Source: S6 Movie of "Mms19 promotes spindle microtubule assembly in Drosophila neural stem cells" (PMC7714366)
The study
The authors compare wild-type larvae with larvae mutant for Mms19 (Mms19P, a P-element insertion in the gene). They use fixed and live third-instar larval brains, mostly neural stem cells (neuroblasts), and in vitro assays to test what Mms19 does in mitosis and for microtubules.

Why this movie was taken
It is the wild-type recording of a pair (the other is the Mms19P mutant) used to measure microtubule growth in cells that no longer divide, the surface glia of the brain. The brain was dissected, mounted live in a steel chamber and filmed with a 100x objective on a spinning disk confocal. Single panel. Green is EB1::GFP, a protein that binds and tracks the growing (plus) ends of microtubules; individual spots were later traced by hand to obtain speeds. One image every 500 ms, 50 frames; the printed clock runs from 00:00 to 00:24 (read as min:s). Scale bar 5 µm.

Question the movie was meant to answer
How do EB1::GFP-labelled microtubule ends move, and how fast, in wild-type surface glia, as the reference for the mutant?

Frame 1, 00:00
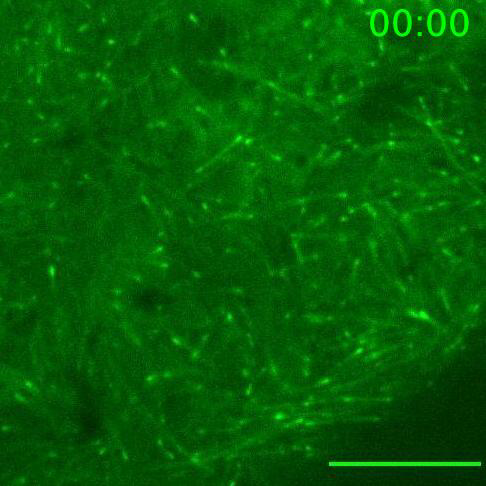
The surface glia are thin, flat cells that wrap the larval brain and help form its blood-brain barrier. The study films them as cells that no longer divide. In other work, the large subperineurial cells grow by becoming polyploid (PMC5818001), while the small perineurial cells outside them still proliferate (PMC11153769). No spindle is seen here, so the microtubules form an interphase network for transport and cell shape. Each microtubule grows by adding GTP-tubulin at its plus end. EB1 recognises the freshly added lattice there and falls off as it matures, so EB1::GFP marks growing ends as short comets and largely loses an end that pauses or shrinks. Comet speed therefore reports polymerisation rate, and this recording sets the wild-type value for asking whether Mms19 affects microtubule growth outside mitosis.

At the start the network is already busy. Roughly 200 EB1::GFP spots crowd a field only about 16 µm wide, as dots and streaks mostly well under 1 µm long. They point many ways and do not radiate from one centre, which suggests dispersed nucleation, as in many differentiated cells, although a single frame cannot show origins or direction. Near the tissue margin, faint filaments run in roughly parallel bundles, probably microtubules aligned along a flattened cell edge. These fainter lines suggest weak EB1::GFP binding along the lattice, and the diffuse haze is probably unbound protein in the cytoplasm.

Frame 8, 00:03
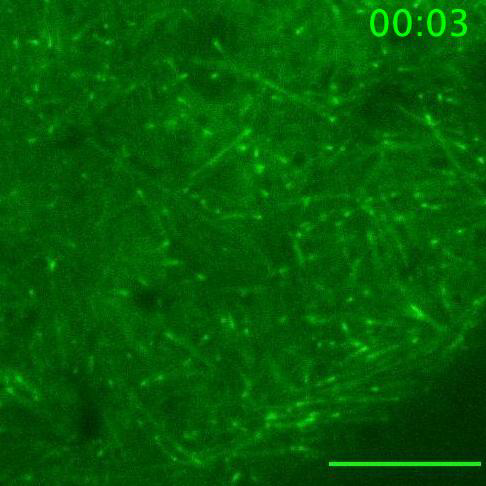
Individual microtubules are now visibly elongating, each adding tubulin at its own tip. The long oblique filament near the middle of the field carries EB1::GFP at its upper end, which advances almost 0.4 µm in roughly 3.5 s, or about 0.1 µm/s. That is near the fast end: moving comets across the field typically grow at about 0.06 µm/s. The filament's lower end also extends, away from the first. Because fast growth belongs to plus ends, this is probably two overlapping microtubules of opposite polarity, not one polymer growing at both ends. A second comet beside the upper tip supports this, since it grows by nearly 0.3 µm back down along the filament. Growth rates and directions thus differ within one small region, which is why many tracks are needed.

Along the margin, one bundled filament tip moves outward by about 0.25 µm while the rest of the bundle keeps its alignment, so growth follows existing tracks. Other comets in the bundle run the opposite way, so its microtubules are of mixed polarity. At least 120 of the roughly 200 spots can be followed through the interval, so most ends are still growing or holding EB1; the others probably stopped, merged or left the focal plane.

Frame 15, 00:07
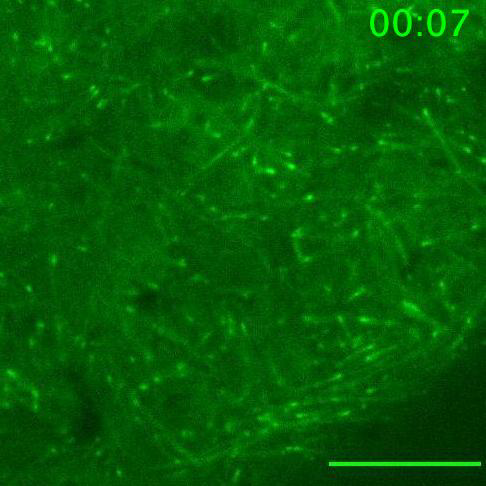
Growth continues, typically at about 0.06 µm/s with the fastest ends near 0.1 µm/s, and the ends differ in how steadily they polymerise. The upper comet of the oblique filament grows on past its earlier tip by about 0.3 µm, and a neighbouring comet beyond it advances the same way by less than 0.2 µm. Beside the shaft, the second comet keeps growing in the opposite direction, by about 0.3 µm. Nearer the margin, another comet covers about 0.25 µm, also opposite to the upper tip. This fits a network of mixed polarity without one dominant organising centre.

Other EB1::GFP structures barely move. A straight segment about 1 µm long stays in place, and comets arriving from the side at both its ends give it a hooked outline. A bright wedge near the margin shifts by 0.2 µm at most. These may be slowly growing ends or EB1 retained on bundled lattice, so not every spot is a useful speed track; about a quarter of the spots followed here move slower than 0.03 µm/s. Comets in the marginal bundle still align with the existing filaments, some running outward and more the opposite way, so guided growth there does not need a shared polarity.

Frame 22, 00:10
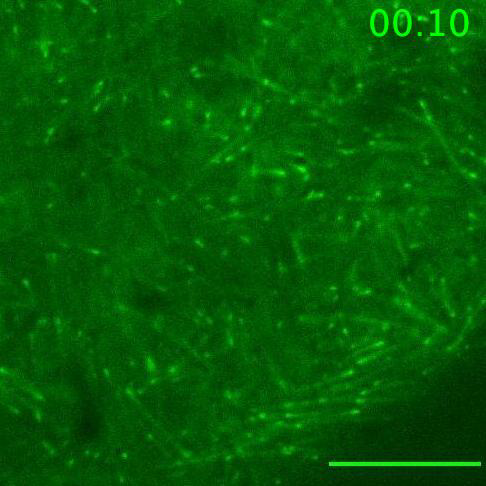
The glial microtubules keep polymerising at a typical 0.06 µm/s, with the fastest ends at about 0.1 µm/s, so growth looks steady at this time scale. In the middle of the field, two neighbouring comets each advance about 0.4 µm in 3.5 s; one leaves a fading EB1::GFP trail, as expected when new lattice matures behind a growing tip, and the other bends as it goes. A long straight filament nearer the tissue edge extends its inward tip by about 0.3 µm.

Other structures have lost EB1. The hooked segment loses the bright comets at both ends but keeps its shaft, and the wedge near the margin dims into a thinner streak, which suggests growth slowed or stopped there. The middle oblique filament's shaft, which had persisted, now largely fades. Its upper comet is still growing, by another 0.4 µm, so that microtubule has probably not depolymerised; EB1 leaving the ageing lattice, or a shift out of focus, fits better.

In the marginal bundle, comets advance in both directions along the same filaments: about five move outward and more than twice as many the opposite way. Its microtubules are aligned but antiparallel, with a bias toward one polarity.

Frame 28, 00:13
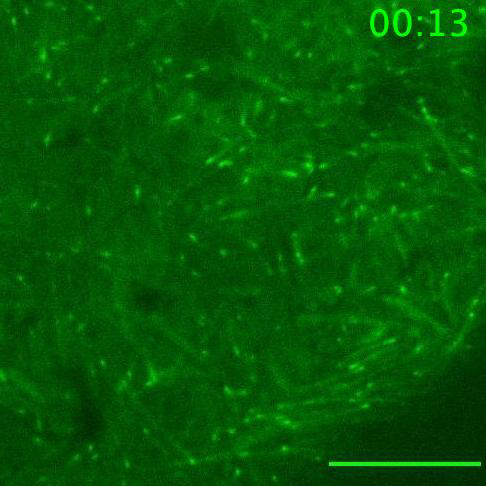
The glial microtubules keep growing, typically at about 0.07 µm/s, with plus ends of opposite polarity working side by side. Near the middle of the cluster of bright ends, one comet is among the fastest, advancing steadily by nearly 0.4 µm in 3 s, while a neighbouring pair grows roughly the opposite way by about 0.2–0.3 µm, brightening as more EB1::GFP gathers on those tips. Two other ends, first joined in one streak, separate as one moves away and the other turns to a steeper angle.

Close by, two comets follow one another along the same curved path, each moving about 0.3 µm. The rear microtubule is probably growing along the one ahead, or bending around the same obstacle.

The inward tip of the long straight filament, which was extending before, slows to roughly 0.05 µm/s yet keeps its EB1, and a second comet follows behind it on the same line. Brightness alone therefore does not report speed. In the marginal bundle, about four comets grow outward and about twelve the opposite way, so the bundle remains antiparallel.

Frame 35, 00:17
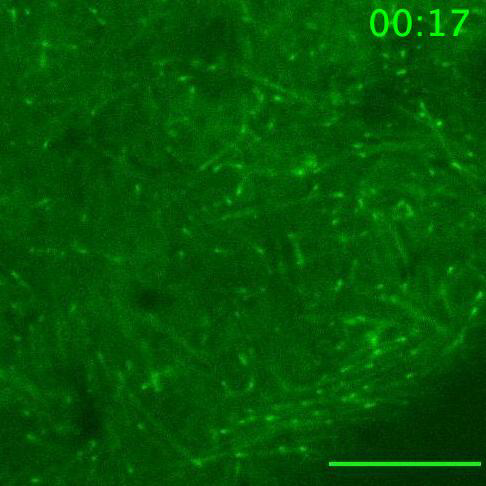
The glial microtubules keep growing at a typical 0.06 µm/s, and some ends trace tight curves. Just inside the marginal bundle, two EB1::GFP comets that began side by side grow apart, each by about 0.2–0.3 µm, and a third grows down to meet one of them. Together they outline a U nearly 1 µm across, whose base then fades. The U is therefore made by several ends, not by one tip turning a corner. Free microtubules are too stiff to bend this tightly through thermal motion alone, so if the arc itself is curved polymer, motors, crosslinkers or an obstacle may hold it. Farther out, several spots draw into a small loop about 0.5 µm across; this could be one bent polymer or crossing tips.

In the central cluster, one comet grows about 0.3 µm toward a bright group and almost merges with it, while another nearby grows about 0.4 µm roughly toward the margin bundle. Brightness there, and at a spot beside the bundle, probably reflects overlapping ends rather than more EB1 per tip.

Growth is not universal: a straight filament about 1 µm long keeps both ends in place throughout, so it is probably paused or stabilised, with EB1 retained on its lattice.

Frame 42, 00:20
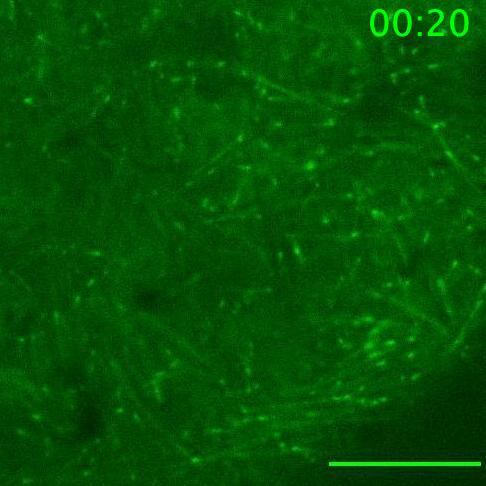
Microtubules in the surface glia keep turning over: crossing ends separate while new growth lights up existing tracks. The small loop breaks up into separate EB1::GFP spots within about 2 s, so it was more likely crossing tips than one bent polymer. The base of the U is dark now, and one comet has grown on down its former arm while the spot on the other arm has almost stopped. EB1 marks only the ends, so the loss of the U does not show whether the arc was curved polymer.

Near the tissue edge, a faint filament gathers EB1 at its inward end and advances about 0.25–0.3 µm, while a neighbouring comet covers a similar distance the same way. That is about 0.07 µm/s, typical of comets across the field. The bright cluster beside the marginal bundle spreads into distinct comets, supporting overlap as the source of its brightness.

The apparently paused straight filament loses much of the EB1 at one end, so its bright part shortens from about 1 µm to about 0.6 µm, and it now carries a bright patch between its ends, which hardly travels. Probably a second microtubule is growing along it slowly, or EB1 is rebinding locally.

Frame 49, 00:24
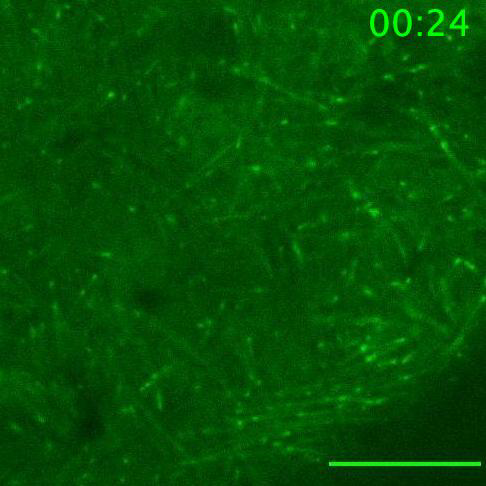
The wild-type glia end the recording with their microtubules still growing, typically at about 0.06 µm/s. Far from the margin, an isolated comet is among the faster ones, advancing about 0.35 µm in 3.5 s. Near the paused straight filament, another comet covers about 0.25 µm while dimming, so that end may be losing EB1 as growth slows.

Near the tissue edge, a comet closes about 0.3 µm on a nearly fixed spot, and the pair forms an arch. Such arches come and go here, again suggesting separate tips meeting. A neighbouring filament loses its bright EB1 tip while its faint shaft remains, so its growth probably paused without visible disassembly. Elsewhere in the interior, another hooked structure likewise resolves into two separate streaks.

The straight filament stays in place but its central patch evens out, which favours local EB1 rebinding over a second growing microtubule. Comets beside the marginal bundle form more parallel streaks, and those within it still run both ways. Individual ends change while the network layout persists. Over the whole recording, comets that clearly travel give a baseline of about 0.07 µm/s, mostly 0.04–0.1 µm/s, for tips that stay in focus.

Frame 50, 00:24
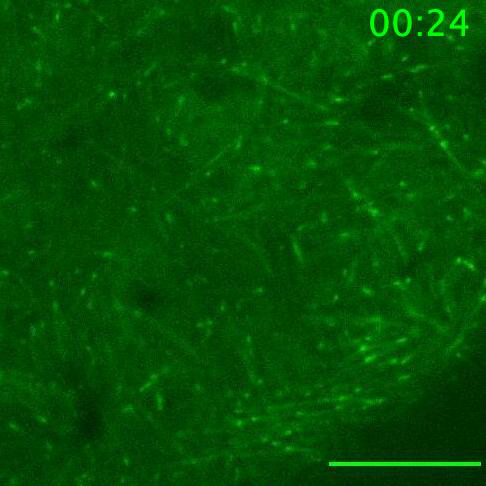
The glial microtubules show no resolvable growth here, because both frames fall within the same clock second, probably one 500 ms step apart. At about 0.07 µm/s, a plus end would add only 0.03–0.04 µm in that time, well below the resolution of the microscope. The isolated interior comet, the arch near the tissue edge and the streaks beside the marginal bundle accordingly stay in place. The small changes in spot brightness and shape are no larger than frame-to-frame noise, so they do not show EB1 loading or leaving.

This persistence fits comets as continuous structures: in HeLa cells half of the EB1 at a growing end exchanges in about 0.24 s (PMC4791250), yet each growing end here keeps its patch. The straight filament also still holds EB1, consistent with a paused or stabilised polymer.

Such small steps help the speed estimate. A typical comet moves much less than its own length between frames, so it can be followed without confusing it with a neighbour, and no faster group of comets appears at this frame spacing. The baseline near 0.07 µm/s therefore does not hide many fast ends, although it still favours tips that stay in focus.

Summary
Surface glia keep a dense interphase microtubule network, and polymerisation at its plus ends recruits EB1::GFP. Roughly 200 EB1 spots were present at 00:00 and growth continued to 00:24, so the network is dynamic with no spindle in view. In the interior, ends grew in many directions with no visible organising centre. Near the tissue margin they followed roughly parallel bundles, but in both directions: about two thirds of the comets ran one way and one third the other throughout.

Individual ends changed within seconds: comets appeared, moved, dimmed and met. The U (00:14–00:17) was outlined by three separate ends, and the loop (00:17) broke up by 00:20, so most such curves were probably meeting or crossing tips.

The layout lasted longer than many comets. The middle oblique filament's shaft was clear at 00:00 and 00:07, nearly lost at 00:13, and back on the same line by 00:20. Its upper comet kept growing away from it for about 22 s (1.8 µm), so that microtubule probably did not depolymerise, and other comets grew back down the line before the shaft returned. From about 00:11 haze and comets dim together, by roughly a third, probably from bleaching, so dimming alone does not prove slowed growth.

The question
Largely answered for this one recording. Wild-type EB1::GFP-labelled ends move as short comets along straight or gently curved paths, in mixed directions in the interior and both ways along the bundles at the margin. Followed in every 500 ms frame, 232 clearly travelling comets had a median speed of 0.067 µm/s, with most between 0.04 and 0.1 µm/s, and the speed hardly changed over the 24 s. About a quarter of the followed spots barely moved (under 0.03 µm/s).

No faster population was found, so the estimate is not a product of matching near neighbours, though it favours ends that stay in focus and is one brain. This movie alone cannot show whether Mms19 affects growth. In the paired mutant recording, the same measurement gives a median of 0.05 µm/s (150 comets): slower, but one movie of each is a hint, not a test.

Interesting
1. Some tracks outlast their comets and carry ends in both directions. The middle oblique filament and a long filament near the tissue edge (00:00–00:24) kept their lines while several comets ran along them in turn. New ends may grow along stable microtubules. Persistence and two-way traffic: confident; guided growth: moderate. Test: tubulin co-label with kymographs along each line.

2. EB1 stays on a nearly fixed straight segment about 1 µm long in the interior (00:00–00:24). Comets arriving at its ends made it look hooked at 00:07, and from about 00:20 EB1 faded from one end, leaving about 0.6 µm. It could be a stabilised polymer or a small bundle with lattice-bound EB1. Sure it persists, unsure why. Test: photobleach it to measure EB1 exchange, and add a tubulin label and low-dose colchicine to test stability.

3. The margin is aligned yet antiparallel, while the interior is mixed (all frames). Cell edges or crosslinkers might align microtubules there without sorting their polarity, giving two-way tracks for transport or a stiff barrier edge. Alignment and two-way growth: confident; polarity bias: moderate; function: a guess. Test: map comet directions with a membrane marker, then deplete candidate crosslinkers such as Shot.

